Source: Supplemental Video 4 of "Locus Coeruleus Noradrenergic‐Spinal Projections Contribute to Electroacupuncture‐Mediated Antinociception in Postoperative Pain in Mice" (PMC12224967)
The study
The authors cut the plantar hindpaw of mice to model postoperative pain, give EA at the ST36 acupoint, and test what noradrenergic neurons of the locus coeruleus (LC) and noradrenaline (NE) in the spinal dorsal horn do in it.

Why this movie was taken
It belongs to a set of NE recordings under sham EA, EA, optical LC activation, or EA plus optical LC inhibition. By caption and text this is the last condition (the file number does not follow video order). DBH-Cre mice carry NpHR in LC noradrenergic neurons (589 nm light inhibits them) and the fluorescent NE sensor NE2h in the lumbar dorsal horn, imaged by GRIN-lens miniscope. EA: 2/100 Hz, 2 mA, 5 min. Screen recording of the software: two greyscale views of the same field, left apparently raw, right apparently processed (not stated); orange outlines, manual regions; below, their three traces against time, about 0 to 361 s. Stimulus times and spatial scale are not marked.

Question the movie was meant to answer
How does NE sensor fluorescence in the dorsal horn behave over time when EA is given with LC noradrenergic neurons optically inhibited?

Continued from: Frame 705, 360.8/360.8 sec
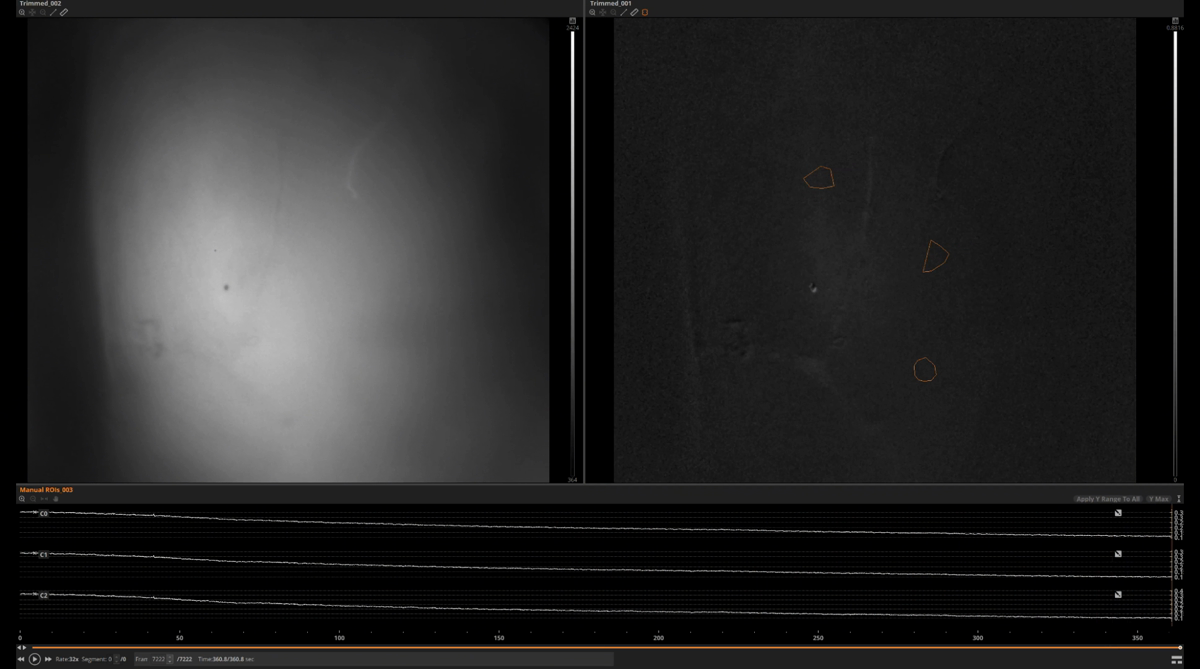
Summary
Noradrenergic LC neurons project to the lumbar dorsal horn, where NE can damp nociceptive transmission. EA probably recruits them through hindlimb afferents, while NpHR under 589 nm light should hold them hyperpolarized. NE2h reports extracellular NE as a diffuse neuropil glow, without resolvable cells.

Throughout 0-360.8 s, the dorsal horn shows no detectable NE build-up. Sensor fluorescence starts at its highest level and falls by 18-19%, almost in parallel in all three regions: gently at first, steeply between about 40 and 65 s, with a near-pause around 67-77 s, then ever more slowly until it is nearly level after about 330 s. No rebound or lasting bright patch appears; the only upward event is a sub-second tick near 42 s, too brief for NE. A 5 min session wholly inside the recording would start by about 61 s and end after 300 s; neither window contains a sustained rise, and the later one contains no abrupt drop. Bleaching, tissue or focus drift and a fall in tonic NE may all contribute, and their shares are unknown. Neither LC firing nor pain was recorded here.

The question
With EA given during LC inhibition, NE2h fluorescence declines and never shows a sustained rise. The movie answers the descriptive question clearly for these three regions: the complete traces show it, and both the raw and the processed field dim from 0.0 through 81.9, 215.8 and 307.0 to 360.8 s.

It answers only partly what NE itself did. The companion recordings move differently: sham EA drifts down about 2% in six minutes, EA alone dips and then climbs about 3-4% by 210 s before sagging slightly, and LC activation climbs about 15%. NE responses in this set thus build over minutes, without sharp edges, so the lack of a step at onset or offset here is weak evidence. A rise of the EA-only size added to this decline would only have slowed it. A response as large as that to LC activation would have shown. The result fits a need for LC output, but one recording per condition, with a decline this large, cannot show that inhibition blocked an EA response. That needs group data, an NpHR-free light control and matched imaging.

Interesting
1. The decline steepens before nearly pausing around 67-77 s, unlike simple bleaching, and the steep phase begins near the brief tick at 42 s. The tick could mark a twitch or stimulus onset, and tonic NE may fall as LC neurons are inhibited. Sideways drift is continuous and does not match the steep phase, but a focus change is possible. Confidence: high for the shape, low for the cause. Test with timed light without EA, an NE-insensitive sensor and an NpHR-free light control.

2. Fluorescence here falls several times more than in the sham recording. LC inhibition may remove tonic NE that sham animals keep, but light exposure also differs: the sham field is dimmer in raw counts. Confidence: high for the difference, low for the cause. Test by matching illumination and by blocking NE binding with an antagonist to find the NE-independent decline.

3. The long tissue edge loses most of its contrast over the recording while the whole field slides by about 0.5% of its width; the branching structure holds its contrast longer and fades late. Specks move with the edge, so most of this is shared movement, though vessels changing calibre could add to it. Confidence: moderate for movement, low for a vascular response. Test with a vessel dye, an inert reference fluorophore and motion tracking.

